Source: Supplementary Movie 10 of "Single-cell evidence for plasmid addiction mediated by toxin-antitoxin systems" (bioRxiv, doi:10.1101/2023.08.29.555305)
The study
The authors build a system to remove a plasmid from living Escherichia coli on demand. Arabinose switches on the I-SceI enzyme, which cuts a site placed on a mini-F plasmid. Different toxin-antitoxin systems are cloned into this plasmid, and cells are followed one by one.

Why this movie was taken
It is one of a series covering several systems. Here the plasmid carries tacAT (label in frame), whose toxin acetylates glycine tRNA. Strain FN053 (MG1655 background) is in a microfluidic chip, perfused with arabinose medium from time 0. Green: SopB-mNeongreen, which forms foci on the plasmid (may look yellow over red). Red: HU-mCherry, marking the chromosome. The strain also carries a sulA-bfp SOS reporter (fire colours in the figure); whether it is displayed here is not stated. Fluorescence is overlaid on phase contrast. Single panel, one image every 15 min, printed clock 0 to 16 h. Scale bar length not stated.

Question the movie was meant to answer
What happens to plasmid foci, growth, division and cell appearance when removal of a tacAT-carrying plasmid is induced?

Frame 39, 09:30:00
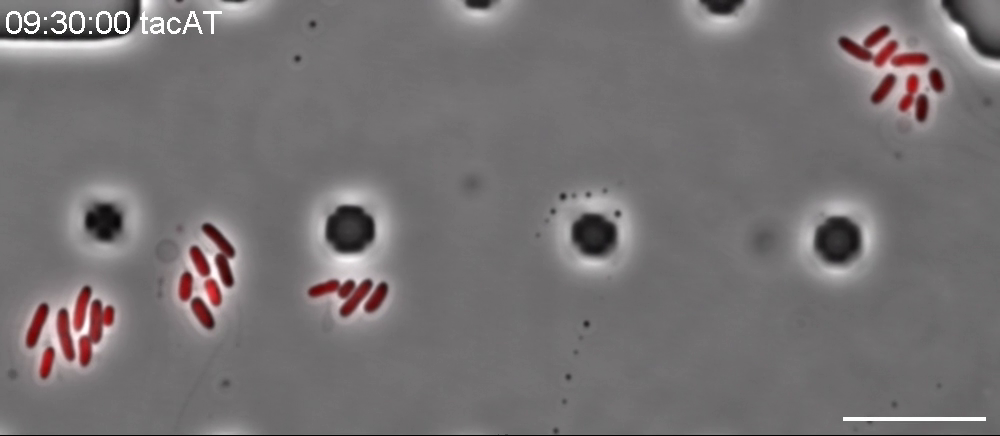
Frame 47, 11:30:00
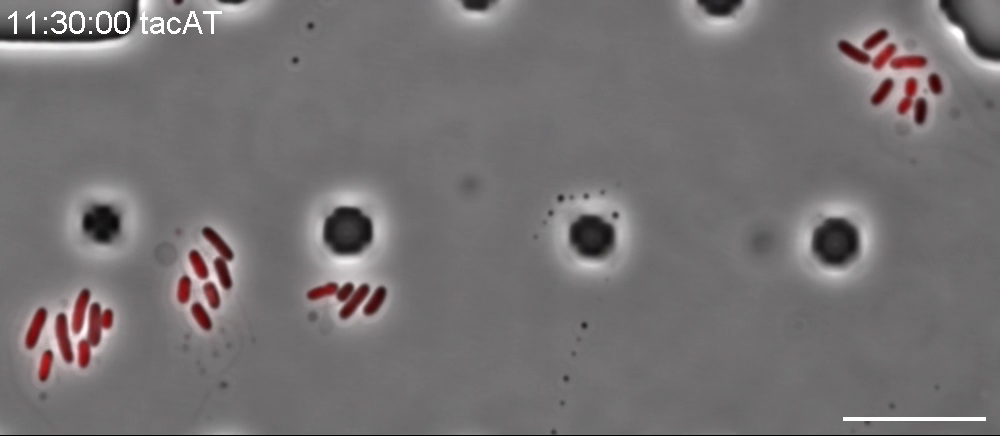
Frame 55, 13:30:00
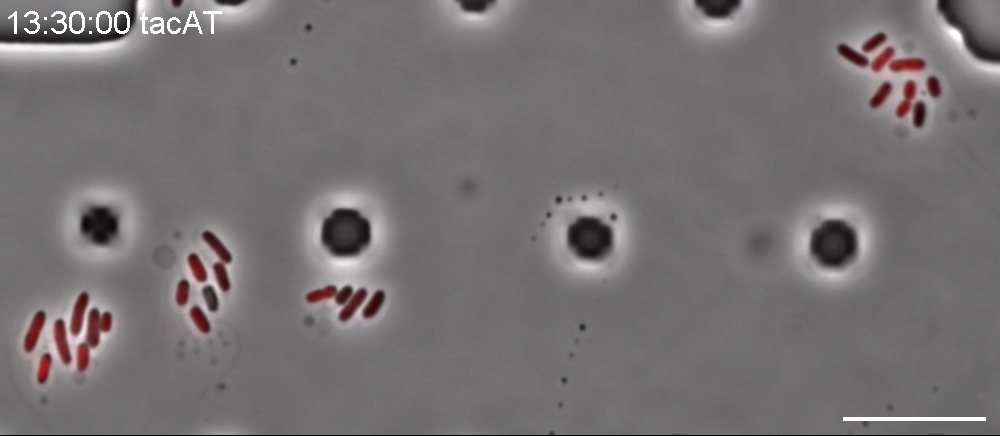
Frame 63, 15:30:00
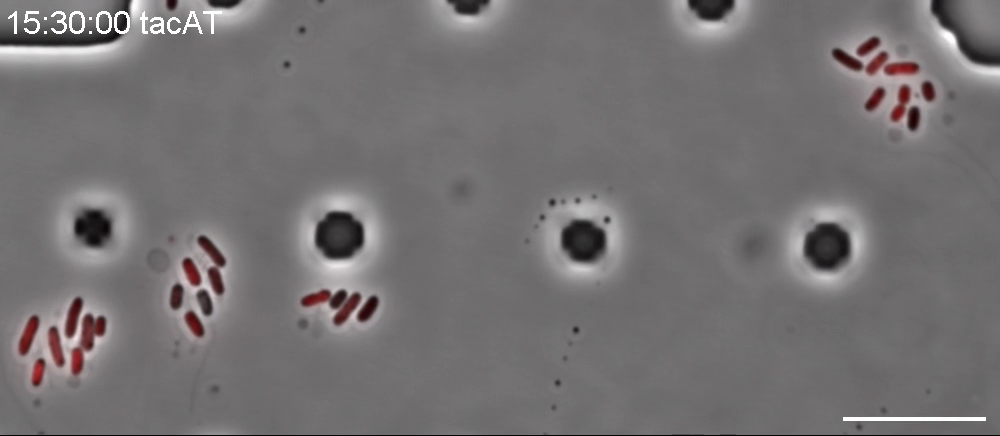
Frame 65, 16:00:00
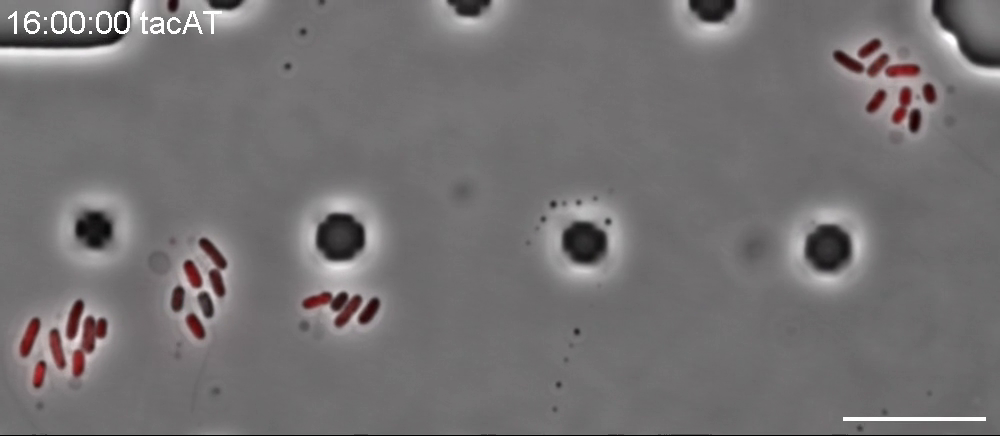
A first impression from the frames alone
A fan of small bodies, some apparently on faint threads, appears as the adjacent cell shrinks and stays for hours. Between 10:30 and 10:45 (frames 43 to 44) several small round bodies appear below the lowest cell of the group of six. In the same interval that cell shortens in a visible step. The bodies then keep nearly the same arrangement from about 11:30 to 14:00. Faint streaks run from the cell side toward several of them, most visibly around 12:15 to 13:30, and one or two look faintly HU-mCherry positive. Only about two clear bodies remain by 15:00. Free debris in a perfused chamber should drift or scatter, so a stable fan suggests tethering. Inference: the shrinking cell may shed excess membrane as tubules that bead into vesicles, or released DNA or polymer may trap vesicles. The alternative is debris caught on residue on the chamber floor. The notes treated these as simple particles and did not link their arrangement to the shrinkage step.

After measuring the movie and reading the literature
Shrinking dying bacterium gains tethered beads on threads
In one E. coli colony that had lost its tacAT plasmid, several tiny bodies, some on visible threads, appeared in the same 15 minutes in which the nearest cell shrank by about an eighth; similar threads with end bodies recur with one other toxin system, but what they are made of, and whether the shrinkage caused them, is untested.

First, the limits. No movie here has a membrane or DNA label, a DNase step or a flow stop, so what the threads are and what made them cannot be settled. And the specific idea that sudden shrinkage sheds the bodies did not hold up as a rule.

What is seen is solid. In one of four tacAT colonies, the lowest cell loses 13% of its area between frames 43 and 44, about seven times the frame-to-frame noise, while two neighbours do not step. In that interval small dark bodies below it go from at most one to five, later seven, then two; four empty boxes stay at zero. Some sit on visible threads. They move relative to a stuck particle, two of them together, so they are held without being glued to the floor. The first reader's tethering inference is right for the bodies with visible threads.

It is not unique to this cell. Threads occur in three of four tacAT colonies and in phd-doc, where long threads carry swinging end bodies: one of five other movies. A thread detector gave hits in 9 of 21 tacAT frames and 11 of 21 phd-doc frames, but 1 of 21 each in vapBC and hok-sok; higBA was unreadable by this method and the empty-vector movie overgrows.

The causal claim is weaker. Bodies first appear in the step interval in three of five tacAT shrinkage steps, before it in one and not at all in one. Automated pairing was close to chance in both movies. Five shrinkage steps in hok-sok and vapBC produced no fan. Long threads also existed hours before this fan, and the adjacent cell was already losing HU. The same-interval timing here is one striking coincidence.

Shed envelope drawn out by flow remains the better reading: four of five bodies carry almost no HU, the shrinking cell's HU does not step, and threads are rare among hok-sok ghosts. Lysis-derived DNA strands catching vesicles, as in streamers, are a serious rival.

The authors report blebbing of unknown cause for tacAT, phd-doc and higBA and print this same colony at 8 h and 16 h; the leftover bodies are visible but unmarked. Supplementary Figure 5 was not available. Tubes and vesicles from dying bacteria, E. coli included, are known. What is left as new is their tethered, hours-long form in two plasmid-cured toxin systems under perfusion.

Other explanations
1) DNA or polymer threads from lysing cells catching vesicles (about 33%). For: long threads precede the bodies; a neighbour is lysing; a pair of bodies passes at frames 40-41. Against: 1 of 21 frames with thread hits in hok-sok despite many ghost cells; absence of HU on threads is weak evidence, since HU may be lost or bleached. Within both 1 and the lead, the neighbouring ghosting cell may be the source and the shrinkage coincidental; its HU falls smoothly over frames 39-52, with no step at 44. 2) Debris on floor residue (about 8%). Rows of particles exist in this chip from time 0 but stay fixed, whereas these bodies move; bodies arriving from upstream and caught on threads would fall under 1. 3) Focus or display artefact (about 4%): neighbours show no step and control boxes stay empty.

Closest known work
Nearest: PMC7532143 (opened, passages): nanotubes extruded only from dying cells; E. coli mostly forms blebs or vesicles and occasionally tubes, under coverslip pressure. Left as new: bodies on threads in perfused, plasmid-cured cells (tacAT, phd-doc) lasting hours. PMC10899753 (opened, passages): the published source; blebbing, no threads in passages read. PMC10710452 (opened, passages): lysis-released DNA forms streamers in a microfluidic device; basis of the main rival. PMC4834629 (opened, passages): vesicles from exploding Pseudomonas; here the shrinking cell stays intact. PMC4963828 (opened, passages): VapC overproduction gives blebs in E. coli; no threads. PMC8386018 (abstract only): plasmolysis at the cell tip with vesicle formation. PMC12153307 (abstract only): outer membrane tubes in Francisella.

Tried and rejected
Shrinkage-to-body link: 4 of 5 tacAT steps and 9 of 11 phd-doc steps had a nearby onset within one frame, against 2.8 and 7.1 by chance. The onset detector is noisy: 126 onsets in vapBC and 78 in hok-sok. Steps at image-border objects were excluded. Five control steps in hok-sok and vapBC: no fan. Thread detector: informative for tacAT, phd-doc, vapBC and hok-sok; it also gave a few early hits in phd-doc (mean 0.25 per frame) and vapBC (0.5), and some tacAT signal comes from fixed particles, so it supports the by-eye reading rather than replacing it; not usable for higBA. HU-filled bodies: mostly not supported. Fixed debris: rejected by motion. First script failed on import.

